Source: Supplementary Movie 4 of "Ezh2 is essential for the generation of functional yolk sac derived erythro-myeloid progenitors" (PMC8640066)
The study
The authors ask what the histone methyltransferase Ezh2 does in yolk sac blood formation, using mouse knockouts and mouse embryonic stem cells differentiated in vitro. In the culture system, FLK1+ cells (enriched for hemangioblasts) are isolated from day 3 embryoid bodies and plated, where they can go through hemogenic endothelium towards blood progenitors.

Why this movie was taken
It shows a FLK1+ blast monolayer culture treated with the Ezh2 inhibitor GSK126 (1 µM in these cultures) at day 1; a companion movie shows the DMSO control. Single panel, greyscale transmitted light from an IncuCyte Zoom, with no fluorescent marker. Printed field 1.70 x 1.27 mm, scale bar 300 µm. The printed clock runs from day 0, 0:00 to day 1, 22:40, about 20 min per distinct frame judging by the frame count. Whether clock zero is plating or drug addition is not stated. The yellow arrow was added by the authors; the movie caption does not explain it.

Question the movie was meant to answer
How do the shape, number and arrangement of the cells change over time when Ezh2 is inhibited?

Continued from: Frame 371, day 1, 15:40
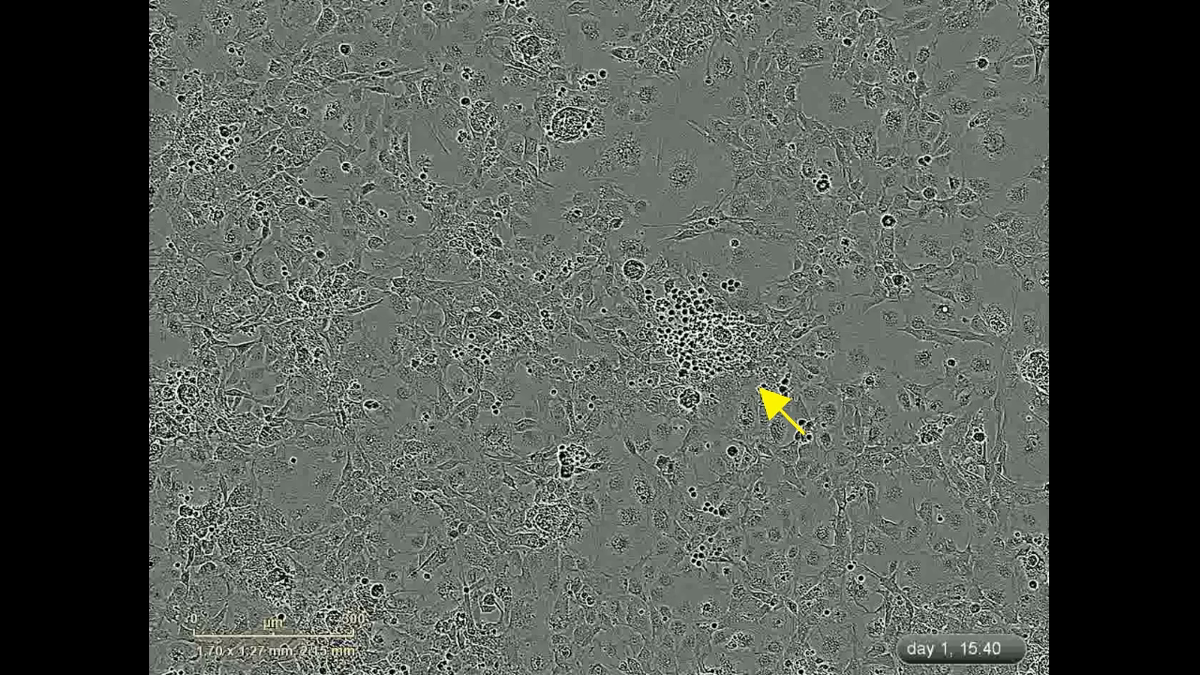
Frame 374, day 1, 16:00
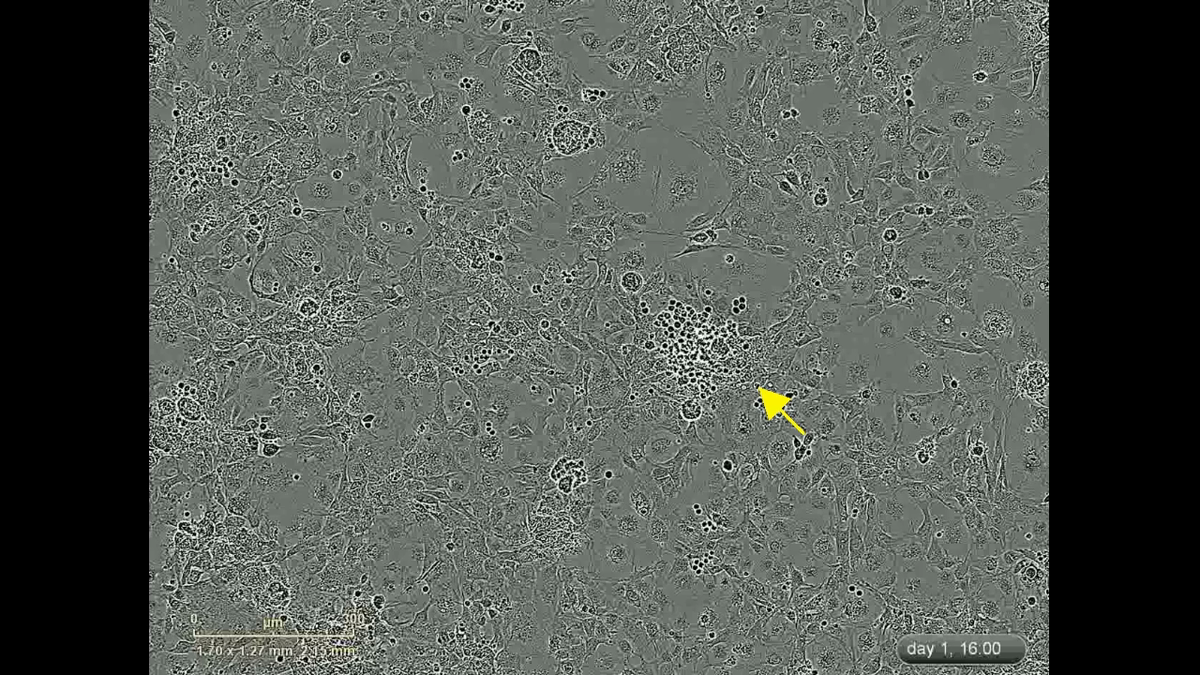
The putative blood progenitors beside the arrow stay gathered as one colony, with no net expansion or dispersal in 20 minutes. The field shifts again, so the narrower gap to the arrow tip is not colony growth. Within the colony, the granular core is less distinct and round cells crowd its edge. They have probably shifted over it, which favours an adherent cluster lying beneath loose cells over renewed cohesion, although focus could also change its clarity. The satellite cells at the colony's upper edge regroup from a short row into a tight foursome, so weak contacts let them move without leaving.

The cluster just below the colony regains a smoother outline, while the granular cluster farther down loses its rounded border and flattens, so its earlier contraction was again reversible. A single round cell now sits beside the cluster above that one; it may have detached or drifted in. The closed sphere is unchanged. None of this can be tied specifically to Ezh2 inhibition.

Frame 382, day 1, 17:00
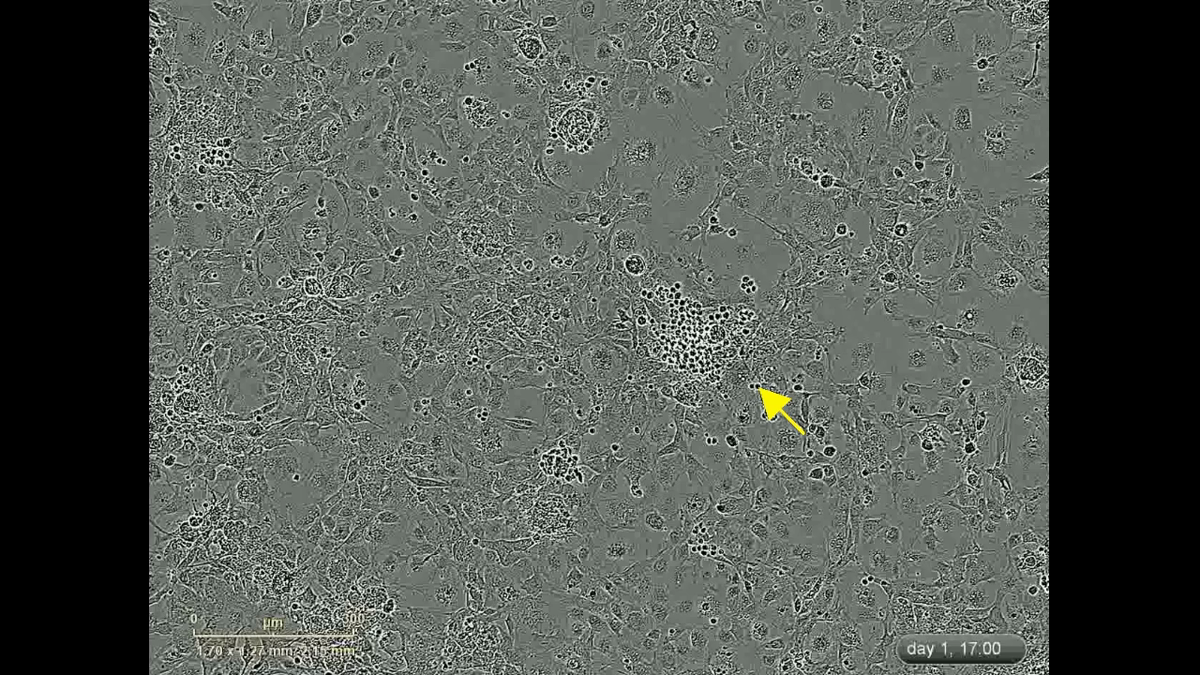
The putative blood progenitors beside the arrow keep their colony at roughly the same extent, with no clear net expansion this hour. Round cells pack most of it and the satellite group at its upper edge stays close by, so these cells are still held locally. The small group well below the colony is more mobile. Its two sets draw together by 16:40, while a pair of round cells seems to leave and travel tens of micrometres toward the colony by 17:00. If it is the same pair throughout, this is local release followed by crawling or drift; the merging also warns that growth in this group need not mean division.

Cluster contraction again reverses: the cluster just below the colony holds a rounded border until 16:40, then flattens and frays, probably as tension falls and cells regrip the substrate. The upper cluster becomes more granular, with round cells along its edge, while the closed sphere persists. None of this yet separates an Ezh2 effect from normal behaviour.

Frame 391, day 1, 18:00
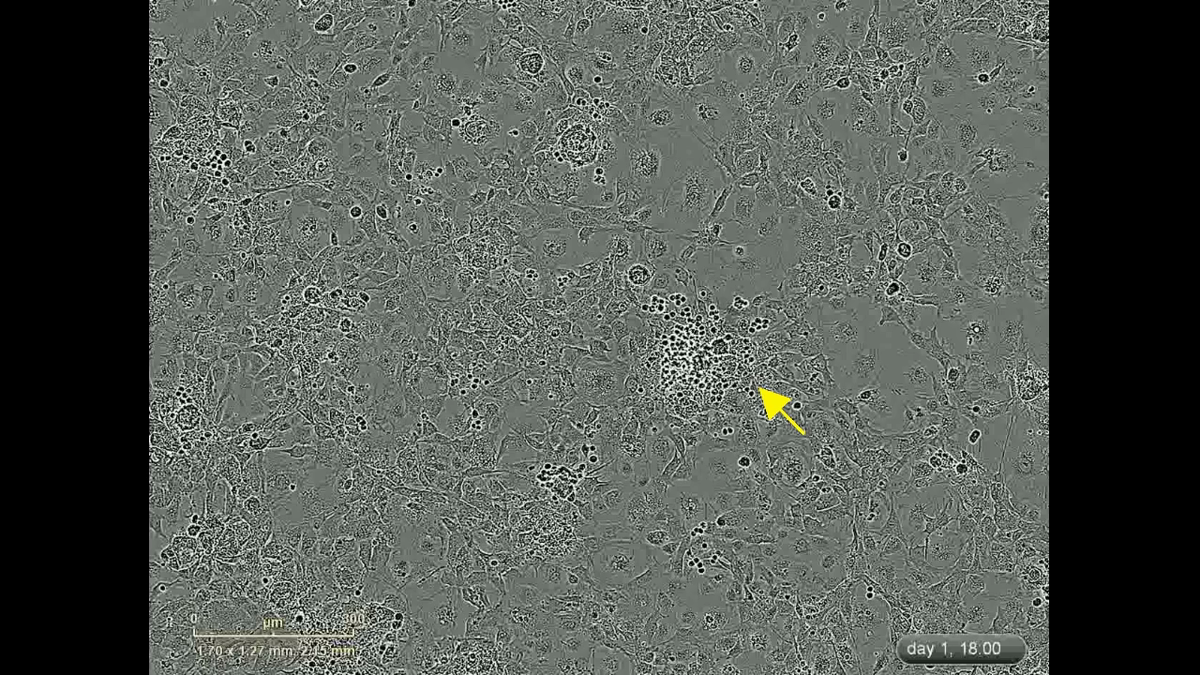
The putative blood progenitors beside the arrow are loosening from the upper edge of their colony, although the main mass remains in place. Once the shared field drift is discounted, an upper lobe opens gaps between its cells, and by 17:40 a knot of about five round cells stands clear at the opposite end of the upper edge, away from the closed sphere, and stays together. Weakening adhesion probably frees small, still-attached groups before single cells; this is local shedding at most, and I cannot separate new division from rearrangement.

The pair that left the small group farther below covers about 55 µm more toward the colony by 17:40, then stops just short of it. That start and stop fits crawling that ends on meeting attached cells, though passive transport remains possible. The small group it left separates again into two sets. The upper cluster keeps its core while two or three round cells come to lie just off its lower edge, probably shed from it. The cluster just below the colony rounds up by 17:20, then flattens, another quick contraction cycle. The closed sphere persists. No Ezh2-specific effect can be isolated here.

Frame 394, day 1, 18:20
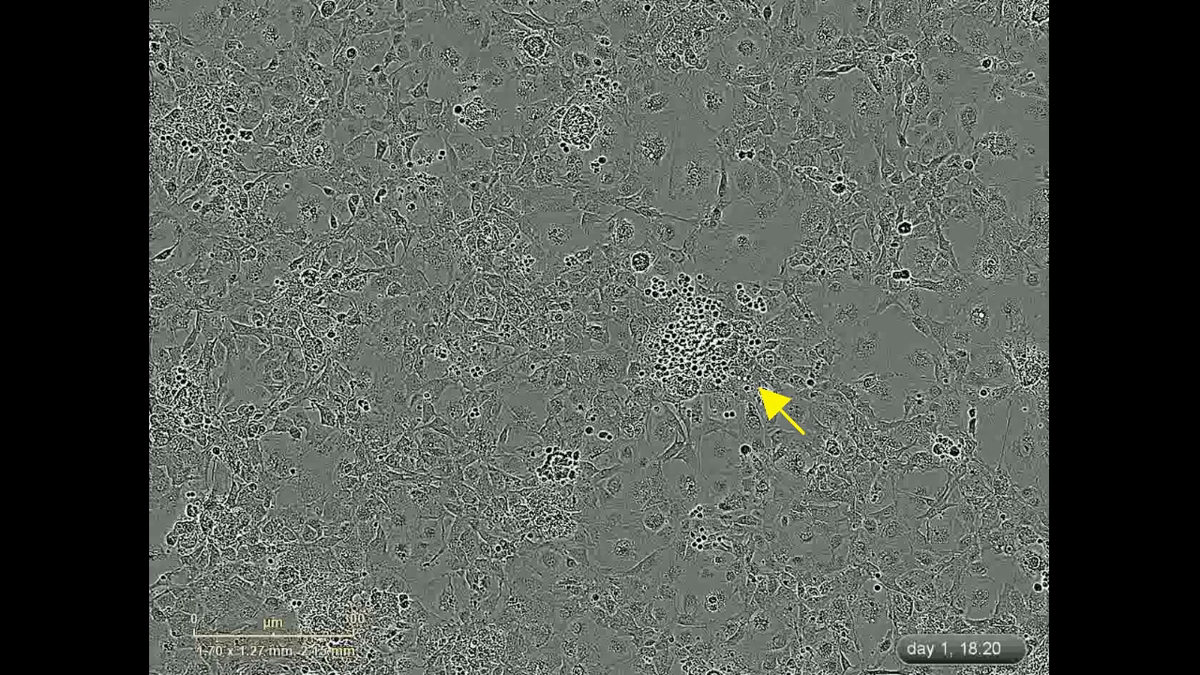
The putative blood progenitors beside the arrow stay as one colony, and the small groups at its edge rearrange without dispersing. After allowing for another shift of the whole field, the separated knot at the end of the upper edge away from the closed sphere and the few round cells near it now lie closer, forming a loose, nearly continuous chain. Weak cell-cell adhesion probably lets such groups slide and rejoin, which tempers my reading of the previous hour as shedding: the separation is local and at least partly reversible. The upper lobe remains an open cluster of individually outlined cells, with no obvious increase in number.

The upper cluster draws its core into a smoother, narrower oval, with round cells still along its lower edge and the shed-looking ones still nearby. A granular patch at the colony's lower border also gains a rounder outline. Both fit brief actomyosin contraction, although focus could contribute. The closed sphere persists. Nothing here distinguishes an Ezh2 effect.

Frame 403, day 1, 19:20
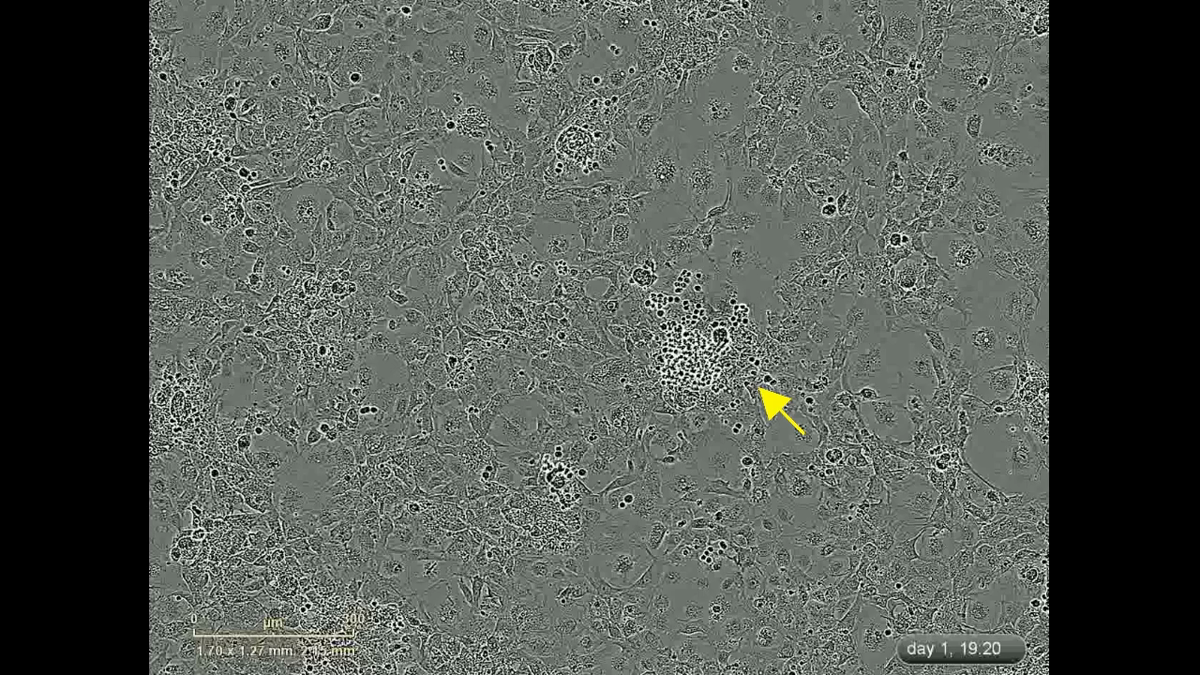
The putative blood progenitors beside the arrow still hold together as one colony while the loose groups at its edge keep rearranging. The separated knot and its neighbouring cells move back against the main mass between 18:40 and 19:20, so their detachment was reversible; the upper satellites open into a looser chain but remain nearby. Weak, renewable adhesion probably explains both.

Beyond the shared field drift, round cells near the small cluster below the colony move most. One returns to the cluster's edge, while a pair, if it is the same pair throughout, moves roughly 100 µm away below the cluster by 19:20. This is a different pair from the one that travelled toward the colony, which still rests near the arrow. Neighbouring round cells thus move in opposite directions over the same hour, which fits crawling better than a common current. The cluster itself compacts until 19:00, then opens into an irregular, grape-like form, probably as cohesion relaxes.

The closed sphere roughens along one side, perhaps its first loosening on this day, though neighbouring cells may simply touch it. None of this isolates an Ezh2 effect.

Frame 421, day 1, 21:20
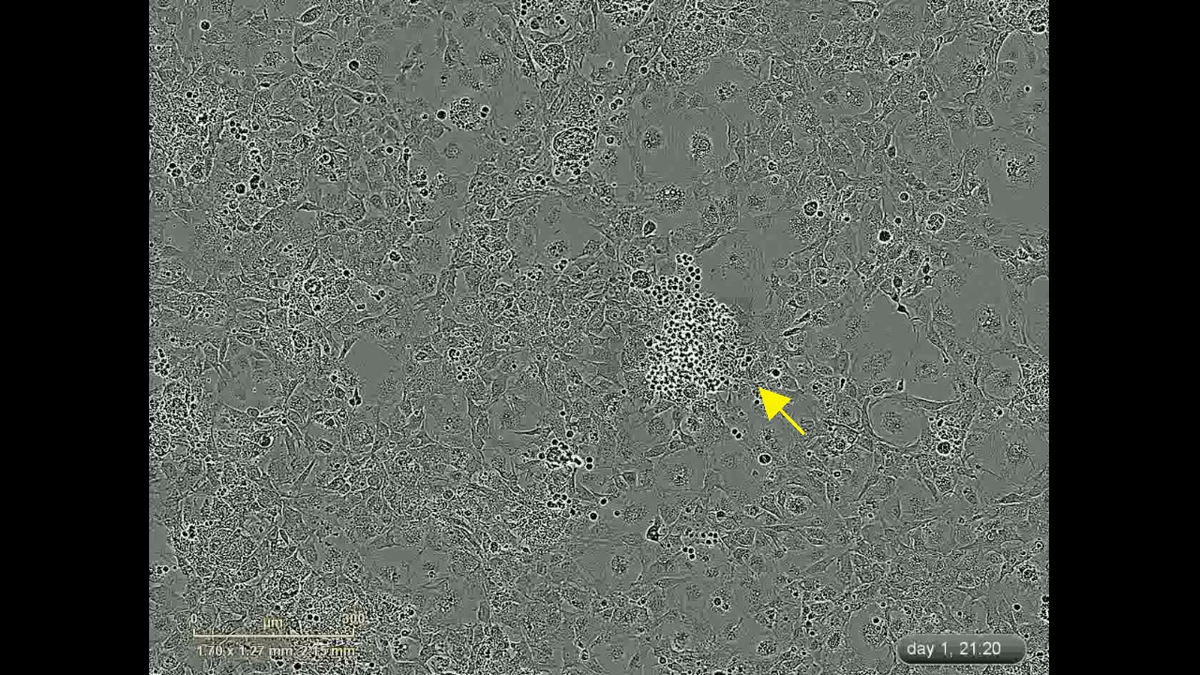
The putative blood progenitors beside the arrow are filling out the loose upper satellites and binding them back to the colony. The satellites, an open chain at 19:20, touch the main mass about 20:00, part from it again at 20:20-20:40, then join it as a tapered lobe by 21:00-21:20. Clearly outlined round cells in this lobe rise from about 25 to nearly 40, while the main mass does not obviously shrink, so division probably contributes alongside cells moving up from the mass. Round cells crowd over the granular core at the upper side, which becomes faint but is still traceable. The colony looks more densely packed, and weak, renewable adhesion still outweighs dispersal.

The small cluster below the colony does the opposite: from about 20:20-20:40 a group of round cells lies apart below it and stays separate while the parent flattens sideways, so local shedding is likely. The upper cluster narrows to an oval with round cells beneath. The closed sphere remains compact against the colony's lobe, so its roughened side was probably neighbour contact, not loosening. An Ezh2-specific effect still requires the control.

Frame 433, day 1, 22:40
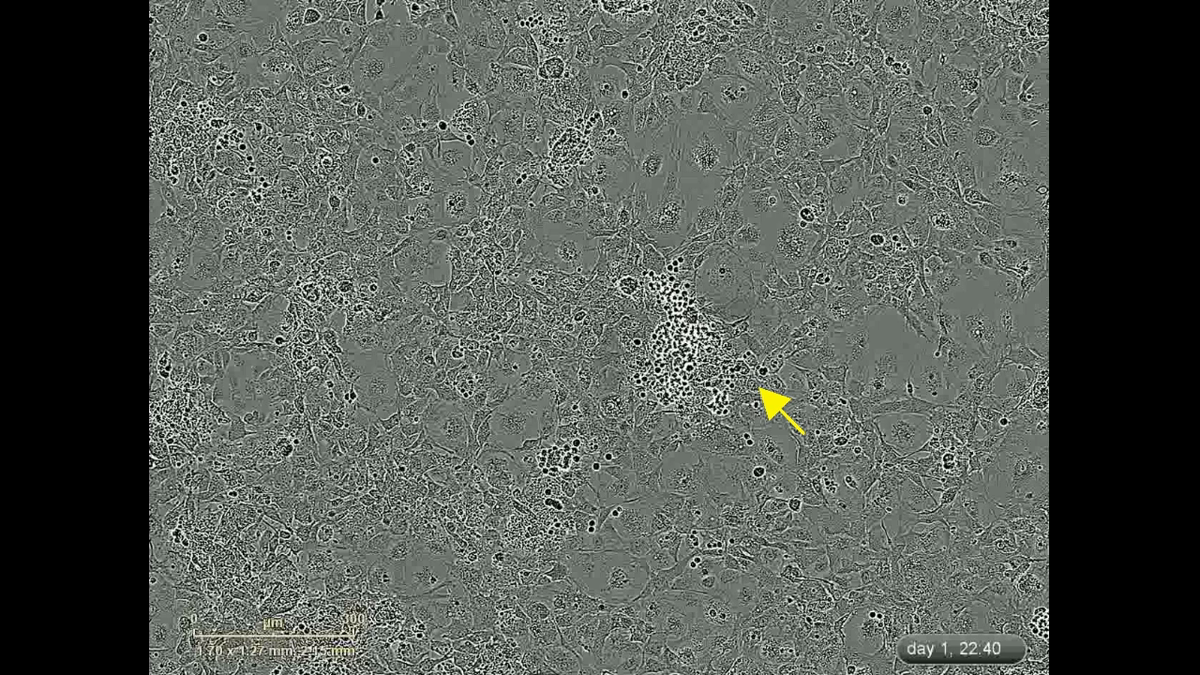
The putative blood progenitors beside the arrow redistribute within their colony rather than leaving it. From 21:40 the broad mass narrows as round cells thin out on the arrow side, leaving a granular patch and a small group at the lower edge. The upper lobe stays filled with round cells and joined by a neck, where the rounded granular core shows again from 21:40-22:00, so weakly bound cells are probably sliding over an adherent base; local respreading could contribute. A few round cells at the lobe's tip part from it at 21:40 and close up again by 22:40.

The small cluster below compacts by 21:40, then opens by 22:00 into a grape-like group that persists, consistent with renewed rounding. The group beneath it becomes harder to see against the granular cluster, but its cells do not rejoin their parent, so that shedding lasts to the end. The upper cluster loses its oval outline, with round cells now along its upper side. The closed sphere remains intact.

By the end, GSK126-treated cultures have formed clusters and one large round-cell colony, without mass dispersal, over a nearly continuous adherent layer. Several apparent gaps, including one beside the upper lobe, are very thin flat cells over 100 µm across with a visible nucleus. Blood identity and any Ezh2-dependent change in pace or yield need markers and the control.

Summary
FLK1+ mesoderm can form adhesive hemogenic clusters, whose cells then lose endothelial adhesion, round up and become blood progenitors. GSK126 blocks new H3K27 methylation by Ezh2, so silencing should weaken gradually as cells divide.

At day 0, 0:00 attached cells were sparse and mostly spread, with rounded cells among them. They crawled and exchanged neighbours through 6:00, associated more lastingly by 12:00, and condensed into a tight cluster beside the arrow by 18:00. Smooth, round cells appeared around that cluster between about 21:40 and day 1, 0:00, probably by endothelial-to-hematopoietic transition, while a granular core persisted. By 9:20 neighbouring groups had merged into one colony, and by 13:40 it held roughly half as many round cells again, probably through division and continued rounding. From 15:40 to 22:40 its cells rearranged, with edge groups separating and rejoining and the upper lobe gaining cells, but did not disperse. Other clusters contracted and relaxed repeatedly. Meanwhile textured, cell-covered area rose from about 36% to 74% at day 1, 0:00 and to nearly the whole field by the end.

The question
Under GSK126, spread, scattered cells become a dense adherent layer containing clusters, and some clusters become groups of round cells. The frames at day 0, 0:00, day 1, 0:00 and day 1, 13:40 show this sequence best. By day 1, 22:40 one large colony dominates, alongside smaller groups and cohesive clusters, without mass release.

The companion DMSO movie follows the same course: cover is almost identical, and an automatic count of round, dark cells rises about 2.4-fold (about 145 to 350) against 2.6-fold (about 105 to 270) in GSK126. In DMSO the arrowed cluster starts rounding about seven hours earlier on the printed clock, and more round-cell groups are scattered through the final field. That cluster was already compact at the first frame, and each condition is a single field, so the difference cannot be assigned to Ezh2. The movie answers partly: inhibition does not prevent clustering or rounding, while timing and yield need replicate fields and blood markers.

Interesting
1. Large round-cell expansion under GSK126 is confined mainly to one site (day 1, 13:40 to 22:40), whereas the DMSO field has several groups. Fewer clusters may be hemogenic, or several nearby ones may have pooled. The localisation is clear in this field; its cause is unknown. Multicolour clonal labelling with a Runx1 reporter and CD41 staining, across many wells of both conditions, would test this.

2. A sphere beside the future colony forms by about day 0, 2:20-3:00 and can be followed to the end. It loosens at about 16:00-21:00, then closes again and produces no obvious round cells. It may have another fate or stronger cohesion, so proximity to rounding cells is not enough to trigger rounding. Persistence is well supported; identity is not. Staining it for VE-cadherin, Runx1 and endoderm markers would help.

3. Some flat cells are very broad by day 1, 22:40, over 100 µm across with a single visible nucleus, and fill what look like gaps. Similar cells appear in DMSO, so GSK126 is not needed for them; smooth muscle-like or endoderm-like fates are possible. Senescence through derepressed Cdkn2a would be worth considering only if they proved more numerous under GSK126. Lineage markers, p16, DNA content and cell area in both conditions would distinguish these.

